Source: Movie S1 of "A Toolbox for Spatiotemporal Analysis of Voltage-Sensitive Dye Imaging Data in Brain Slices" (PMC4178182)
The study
The authors built software that turns voltage-sensitive dye movies of acute mouse hippocampal slices into 2D maps (position, time), and used it to compare control and Arx conditional mutant (epilepsy model) slices.

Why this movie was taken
To show how one recording is converted. One slice; whether control or mutant is not stated. The temporoammonic pathway is stimulated electrically (four stimuli at 10 Hz, first at t = 0). Warm colours mean depolarization, cool colours hyperpolarization, grey near zero (scale ±0.125% ΔF/F). Panel a: camera image with pseudocolour only on pixels beyond 1.5 SD of baseline noise; black lines outline segments (about 0.1 mm wide) of stratum radiatum; white lines mark the hilus/CA3 and CA3/CA1 borders. Panel b: average of each segment. Panel c: raster built one column per frame; rows from bottom to top run hilus, CA3, CA1. Clock printed, -68 to 530 ms, 2 ms per frame. Camera pixel 0.025 mm; no scale bar.

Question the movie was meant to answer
Where and when does the voltage signal change along the stratum radiatum around stimulation, and how does the raster represent it?

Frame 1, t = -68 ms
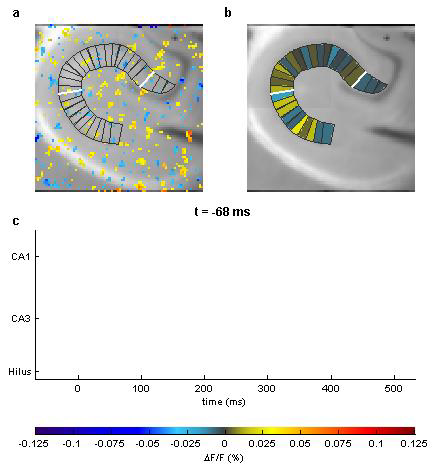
This is an acute mouse hippocampal slice whose membranes carry a voltage-sensitive dye, so each pixel pools potential from many dendrites, axons and possibly glia rather than reporting single spikes. The sampled strip begins at its short end in the hilus, curves through CA3 and ends in CA1. In stratum radiatum, pyramidal cell apical dendrites normally receive CA3 axons: recurrent collaterals within CA3 and Schaffer collaterals in CA1. The temporoammonic path instead brings entorhinal input mainly to the distal dendrites in stratum lacunosum-moleculare. Stimulating it therefore asks how far that input, with any CA3 relay it recruits, depolarizes radiatum, and whether interneuron-driven inhibition follows. Four shocks 100 ms apart will also test how the circuit sums or depresses with repetition.

For now the network is at rest, 68 ms before the first shock. Suprathreshold pixels of both polarities are scattered across the slice without following any layer, and neighbouring segments differ in sign, with averages mostly within about ±0.03%. That is best read as recording noise, since a synaptic response should be coherent across adjacent dendrites, although weak spontaneous activity cannot be excluded. The raster is still empty; each frame's segment averages will become one column, ordered from hilus to CA1.

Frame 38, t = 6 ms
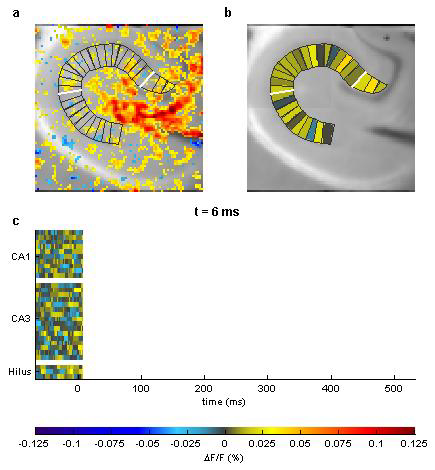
The first shock has fired temporoammonic axons, and membranes in the fibre zone and their targets are depolarizing. Up to 6 ms before the shock the slice stayed incoherent, supporting the noise reading. A signal hugs the dark, probe-like shadow (probably the stimulating electrode) by 2 ms, and by 6 ms a continuous band, locally reaching about 0.1%, runs from there into the tissue enclosed by the CA1-CA3 arc. That lies on the distal-dendrite side of radiatum, consistent with stratum lacunosum-moleculare, perhaps with adjacent dentate molecular layer. At this latency the signal probably mixes axonal spikes with early monosynaptic glutamatergic EPSPs; dye alone cannot separate them.

Stratum radiatum barely responds. Most segments are slightly positive, commonly 0.01-0.03%, with one or two near the hilus-CA3 border approaching 0.04%, while isolated segments remain negative. Single segments are still within their flicker, but CA3's average, about 0.012%, already exceeds anything it showed at rest (0.003% at most), so its shift is real; CA1's average of about 0.008% does not yet stand out. Early recruitment, dendritic spread or light scattered from the bright band could explain it. The raster's newest columns only hint at this common shift, and they miss the strongest response because it lies outside the sampled strip.

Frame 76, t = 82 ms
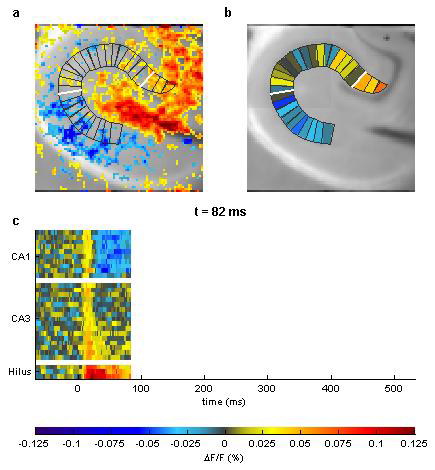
The first shock has produced a brief excitation along the whole strip, followed by opposite responses at its two ends. Radiatum reaches half its peak 8-9 ms after the shock, CA1 no later than CA3 or hilus, so a slow hilus-to-CA1 relay is not evident. By 18 ms, depolarization saturates the scale around the hilar end, probably including dentate molecular layer; radiatum is about 0.1% in hilus, 0.04-0.06% in hilar-side CA3 and mostly 0.02-0.04% in the rest of CA3 and CA1.

CA1 then reverses. The hyperpolarization appears at 22-24 ms on its cell-body side, spreads into radiatum by 26-28 ms, and averages about -0.04% near 44 ms, with single segments beyond -0.05%. It is deepest toward the cell bodies, stops near the CA3 border and is still about -0.02% at 82 ms. That layout fits feedforward GABAergic inhibition onto pyramidal somata and proximal dendrites; temporoammonic stimulation does evoke feedforward inhibition in mouse CA1 (PMC3829835). CA3 settles near baseline, later at its hilar end, perhaps because excitation and inhibition balance. Hilus remains at about 0.05%. Near the electrode, depolarization dips to about a third of its peak by 32-36 ms, then rebuilds without another shock, possibly through NMDA receptors or glia.

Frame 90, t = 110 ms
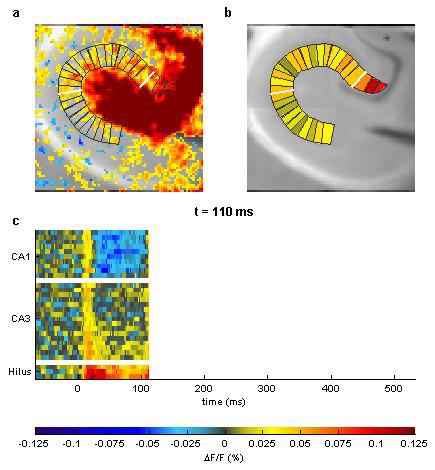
The second shock, at 100 ms, has re-excited the circuit before it recovered from the first. Up to then, CA1 inhibition weakened toward the CA3 border but persisted elsewhere at about -0.03%, while the rebuilt depolarization near the electrode did not relax: it held near 0.08% until the shock, even as the probable dentate molecular layer stayed near half its early level. By 106 ms, the fibre zone and part of a curved band around the hilar end, probably dentate molecular layer, saturate the scale while CA1 is still mixed or slightly negative. By 110 ms all of radiatum is positive: mostly 0.01-0.035% in CA1, 0.02-0.045% in CA3 and up to 0.1% in hilus.

New EPSPs have evidently outweighed the remaining CA1 hyperpolarization, swinging its average by about 0.04% within 10 ms. The saturated zone is larger than at the same delay after the first shock, but it started from residual depolarization, so summation may explain this without presynaptic facilitation. CA3 and CA1 turn positive almost together, which again argues against a slow relay.

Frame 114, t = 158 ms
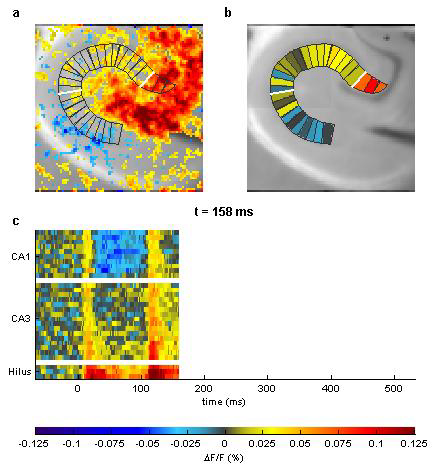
The second shock evokes a larger excitation than the first, and the inhibition that follows in CA1 is later and much weaker. By 118 ms hilus saturates near 0.125%, adjoining CA3 reaches about 0.09-0.1%, and the rest of CA3 mostly 0.04-0.07%, each about half as large again as after the first shock. CA1 peaks only slightly higher, about 0.04% against 0.035%, but it climbs there from -0.02%, so its upward swing is nearly doubled. Residual depolarization cannot explain that. It favours facilitated glutamate release, a greater driving force for EPSPs in hyperpolarized dendrites, or depressed GABA release; in mouse CA1, GABA-A potentials evoked directly from interneurons do show paired-pulse depression at 100 ms (PMC3898519). The dye cannot separate these. The gain in hilar-side CA3 might include facilitating mossy-fibre input, though spread from the dentate is possible.

Depolarization then falls. CA1 turns negative first at its end far from CA3, around 134-142 ms, but at 158 ms that half averages only about -0.01%, with no segment much beyond -0.015%, and segments near CA3 are mixed. After the first shock, nearly all of CA1 was negative by 28 ms, reaching about -0.04%. Hilus stays at 0.07-0.1%, and hilar-side CA3 remains positive, so the balance has shifted toward excitation.

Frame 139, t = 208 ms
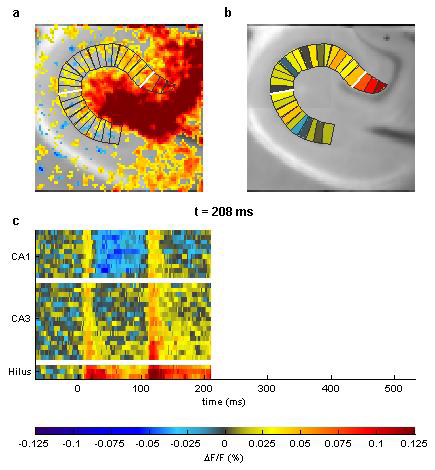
The third shock, at 200 ms, is re-exciting a circuit whose CA1 inhibition stayed weak throughout the preceding interval. After the second shock, CA1 radiatum never regained its earlier coherent hyperpolarization. Its far half averaged only about -0.01%, with single segments touching -0.02 to -0.035%, while the half near CA3 lay around zero; patches toward the cell-body side were still negative at 200 ms. This supports a lasting loss of net inhibition rather than only a delay, consistent with depressed GABA release or with overlapping slow excitation.

Hilus fell only to about 0.06%, and depolarization near the electrode waned slowly. That is long for AMPA-receptor EPSPs alone, so NMDA-receptor current or glia may contribute: astrocytes depolarize with potassium and with glutamate uptake, and in rat hippocampal slices blocking the glial transporter halved the time integral of the dye signal (PMC4455916).

By 208 ms, the fibre zone and probable dentate molecular layer saturate, hilus reaches about 0.07-0.115%, and adjoining CA3 0.03-0.05%. CA1 near CA3 reaches 0.015-0.045%, but its far half remains mixed around zero, perhaps because residual inhibition opposes the new EPSPs there. At 8 ms, the response is probably still rising.

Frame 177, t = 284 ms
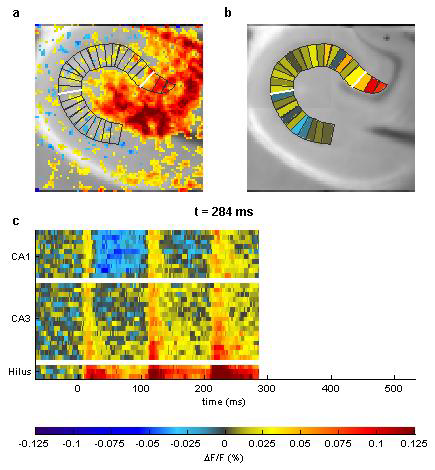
The third shock drives a CA1 depolarization that lasts much longer than the earlier ones. By 220 ms, hilus saturates, adjoining CA3 reaches about 0.1%, and CA3 and CA1 mostly reach 0.03-0.07%, including the far CA1 segments that lagged at 208 ms. CA1's average peak rises again, from about 0.04% to 0.05%, whereas CA3 is no larger than after the second shock, so the two regions no longer scale together. Duration changes more clearly. CA1's near half holds about 0.02% through 258 ms and its far half stays just above zero, at a delay when it was near -0.035% after the first shock. Around 272-284 ms the far half averages zero, with only one segment repeatedly near -0.02%.

Since CA1 began near baseline, carry-over depolarization does not readily explain this. Inhibition has probably weakened further, through depressed GABA release or a reduced GABA-A driving force, though growing NMDA-receptor current or glial depolarization could also mask it. Hilus averages about 0.08% at 272-284 ms, against 0.065% at the same delay after the second shock and 0.043% after the first, so slow depolarization is accumulating there.

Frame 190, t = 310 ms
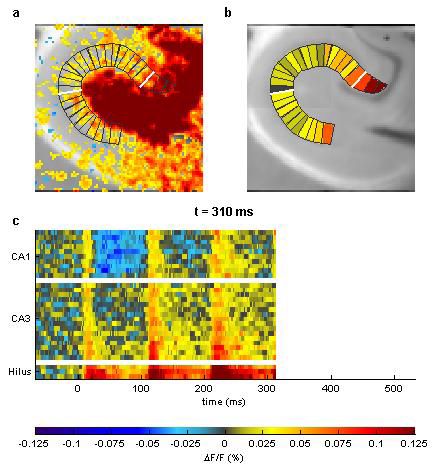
The fourth shock, at 300 ms, is driving another excitation that starts in the fibre zone and then involves radiatum. Beforehand, CA1 radiatum relaxed to near zero, with negative patches toward its cell-body side through 302 ms, so some net inhibition may have survived the third shock, though far less than after the first. Hilus had fallen to about 0.07%, still above the 0.06% and 0.05% it held before the third and second shocks.

By 306 ms, the distal-dendrite zone saturates while CA1 is only marginally positive. By 310 ms, saturation fills most of the tissue inside the arc, hilus approaches 0.125%, adjoining CA3 reaches about 0.03-0.065%, and most of CA1 reaches 0.01-0.04%. This few-millisecond delay fits distal EPSPs spreading along dendrites, though fast synaptic recruitment is possible. CA1's far end is strongest, about 0.07%. Closeness to the activated fibres cannot be the whole reason, since the same segment reached only about 0.03% at this delay after each earlier shock; its input has probably facilitated, or its inhibition weakened, with repetition. At 10 ms, the saturated zone exceeds that at 110 ms, but clipping hides how much its amplitude grew.

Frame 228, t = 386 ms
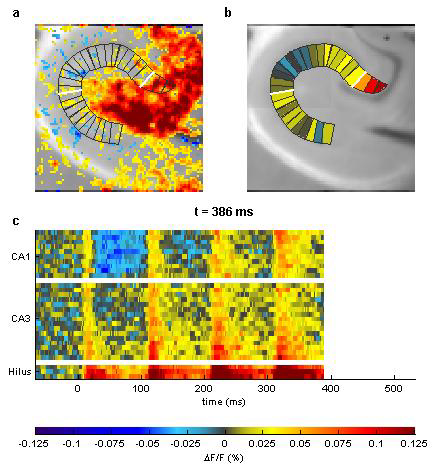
The fourth shock's excitation peaks, then decays within tens of milliseconds in radiatum but slowly in the fibre zone and hilus. By 322 ms, CA1 reaches about 0.04-0.065% along its whole length and hilar-side CA3 about 0.065-0.085%, while hilus saturates. CA1's far half peaks near 0.065%, its highest of the train, whereas CA3 has not grown since the second shock. CA1 also stays depolarized longer than before: its far half averages about 0.02% at 360-372 ms and 0.01% at 374-386 ms, against 0.008% and zero at the same delays after the third shock. The shift toward excitation is therefore still progressing rather than levelling off, whether inhibition keeps weakening or slow excitation keeps building.

Toward CA1's cell-body side only sparse negative patches return and the average stays near zero, so surviving net inhibition is not shown. At 386 ms, several adjacent CA3 segments near CA1 are also weakly negative, but a single frame cannot separate this from flicker. Hilus averages about 0.09% at 372-384 ms, above the 0.08% at this delay after the third shock, so slow synaptic or glial depolarization is still accumulating there.

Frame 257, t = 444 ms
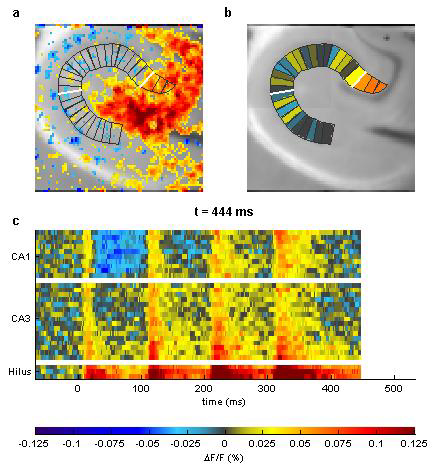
With no shock at 400 ms, the circuit is winding down: no segment re-excites on the 100 ms rhythm, so each earlier burst depended on its stimulus and this slice shows no self-sustained discharge.

CA1 radiatum returns to about zero. Its segments flicker either way about as much as they did at rest, with the far half averaging only about -0.004% at 420-444 ms, and the coherent hyperpolarization that followed the first shock does not return even 144 ms after the last. Net inhibition therefore remains weak or is balanced by residual excitation. The CA1-side half of CA3 is already at baseline from about 386 ms, averaging within 0.003% of zero, so the negative segments at 386 ms were probably flicker rather than inhibition. CA3's hilar side lags, still about 0.015% at 400-420 ms and near zero only toward 430-450 ms.

Hilus falls from about 0.08% around 390 ms to a more uniform 0.06%, and the depolarized fibre zone shrinks and largely drops below saturation. This gradual, still incomplete decay favours lingering NMDA-receptor current or glial depolarization as glutamate and potassium are cleared, rather than continued firing, though the dye cannot separate these.

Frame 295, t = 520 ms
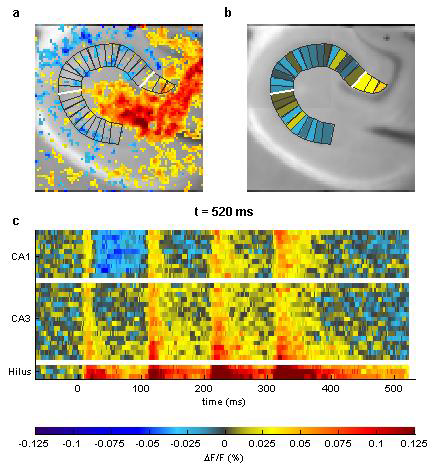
With the stimulus train over, radiatum slips slightly below its starting level while the fibre zone and hilus keep repolarizing slowly. The far half of CA1 averages about -0.01%, with single segments to -0.025% at 520 ms, while segments near CA3 stay around zero. CA3 becomes weakly negative along most of its length by 490-520 ms, about -0.008% in both halves, as residual depolarization near the hilus fades.

At 200 ms or more after the last shock, this could be slow GABA-B inhibition or afterhyperpolarization unmasked as excitation decays. However, it is several times weaker than the first CA1 hyperpolarization. The negativity is stronger outside the strip, on CA3's oriens and alveus side, where it grows to about -0.015% from 470 ms on; other edges of the field do not follow, so uniform dye bleaching is unlikely, but local baseline drift may contribute.

Hilus fluctuates but falls overall, from about 0.06% to 0.03-0.04%. The depolarized zone inside the arc is smaller, yet its core still approaches or exceeds 0.1%. Such a tail remains compatible with NMDA-receptor current or glial depolarization during glutamate and potassium clearance; recovery is incomplete.

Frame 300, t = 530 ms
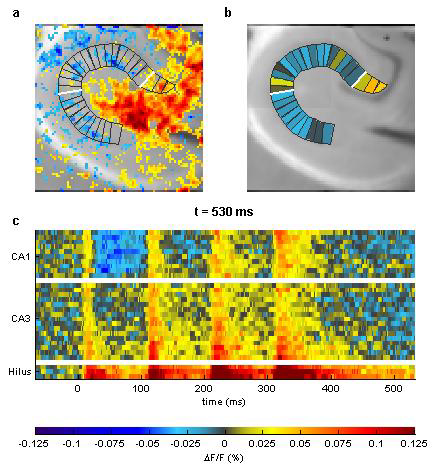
The circuit changes little in these last 10 ms: radiatum stays weakly negative while the fibre zone and hilus remain depolarized, so recovery is incomplete 230 ms after the last shock. CA1's near half slips from mixed to about -0.02%, carrying the CA1 average from about -0.007% to -0.017%. That exceeds its resting flicker, but it arrives without a shock in the last four frames and is less than half the first hyperpolarization, so it cannot be told from slow drift. Neighbouring CA3 does not follow: its two or three segments beside CA1 stay near or above zero. Hilus averages about 0.035-0.04%, its three segments spread between about 0.01 and 0.065%, with the lowest beside CA3. The core inside the arc still reaches about 0.1%, in keeping with slow synaptic or glial depolarization.

The completed raster preserves the main sequence: near-simultaneous excitation after each shock, strong CA1 hyperpolarization only after the first, and persistent hilar depolarization. By averaging across radiatum, it omits the larger fibre-zone response and the CA1 signals toward the cell bodies.

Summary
Temporoammonic axons carry entorhinal input to distal dendrites, and the dye reports the summed potential of many membranes. Before t = 0 the slice showed only incoherent flicker. By 6 ms after the first shock the fibre zone inside the CA1-CA3 arc depolarized, and by 18 ms so did all of radiatum: about 0.1% in hilus, 0.04-0.06% in hilar-side CA3, mostly 0.02-0.04% elsewhere. CA1 then reversed, first on its cell-body side, and radiatum stayed hyperpolarized from about 26 ms almost to the second shock, averaging about -0.04% at its deepest, probably through feedforward GABAergic inhibition.

Shocks at 100, 200 and 300 ms evoked larger excitation. CA3 was already maximal after the second shock, whereas CA1 kept growing to the fourth (average peaks about 0.035 to 0.055-0.06%) and stayed positive longer each time, to about 380 ms after the last. CA1 hyperpolarization almost vanished. The balance had therefore shifted toward excitation, by weaker inhibition, stronger excitation or both. Hilus climbed stepwise, from 0.05 to 0.06, 0.07 and 0.08% just under 100 ms after each shock. Without a shock at 400 ms, no new burst appeared. By 530 ms CA3 and CA1 were slightly negative, perhaps partly from drift, while hilus and fibre zone remained depolarized.

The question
For this slice, the movie answers clearly at the scale of segments. Each shock depolarized hilus, CA3 and CA1 within roughly 10-20 ms (110 ms frame), most strongly and persistently in hilus. Strong, coherent hyperpolarization occurred only in CA1, between the first two shocks. The raster turns each frame's segment averages into one column, so excitation appears as vertical bands, CA1 inhibition as a block, and hilar persistence as a horizontal stripe (530 ms frame). It loses differences within segments and everything outside the strip, including the strongest response. Which synapses and cells act is only partly answered, and control versus mutant not at all.

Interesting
1. CA1 hyperpolarization fades after one shock. This could reflect depression of GABA release (in mouse CA1, GABA-A potentials evoked from interneurons depress at a 100 ms interval, PMC3898519), a shifted chloride gradient, or masking by slow excitation. The fading is clear; the cause is uncertain. GABA-A and GABA-B blockers, with pyramidal-cell recordings of inhibitory currents at 10 Hz, would separate these.

2. Hilus and the fibre zone stay depolarized 230 ms after the last shock, and hilus accumulates with each shock. I am confident of both, but unsure whether NMDA-receptor current or glial depolarization, by potassium or glutamate uptake, sustains it; in rat slices blocking glial glutamate uptake halved the dye signal's integral (PMC4455916). NMDA-receptor and transporter block, potassium electrodes and astrocyte recordings would test this.

3. CA3 repolarizes unevenly after the fourth shock: its CA1 side nears zero by about 380-390 ms, its hilar side only around 430-450 ms. This could mean stronger mossy-fibre or recurrent drive near the hilus, or spread from the dentate. I am moderately sure of the gradient, since the raster is noisy. Repeated trials, with and without mossy-fibre suppression by a group II mGluR agonist, and a cut between dentate and CA3 would help.

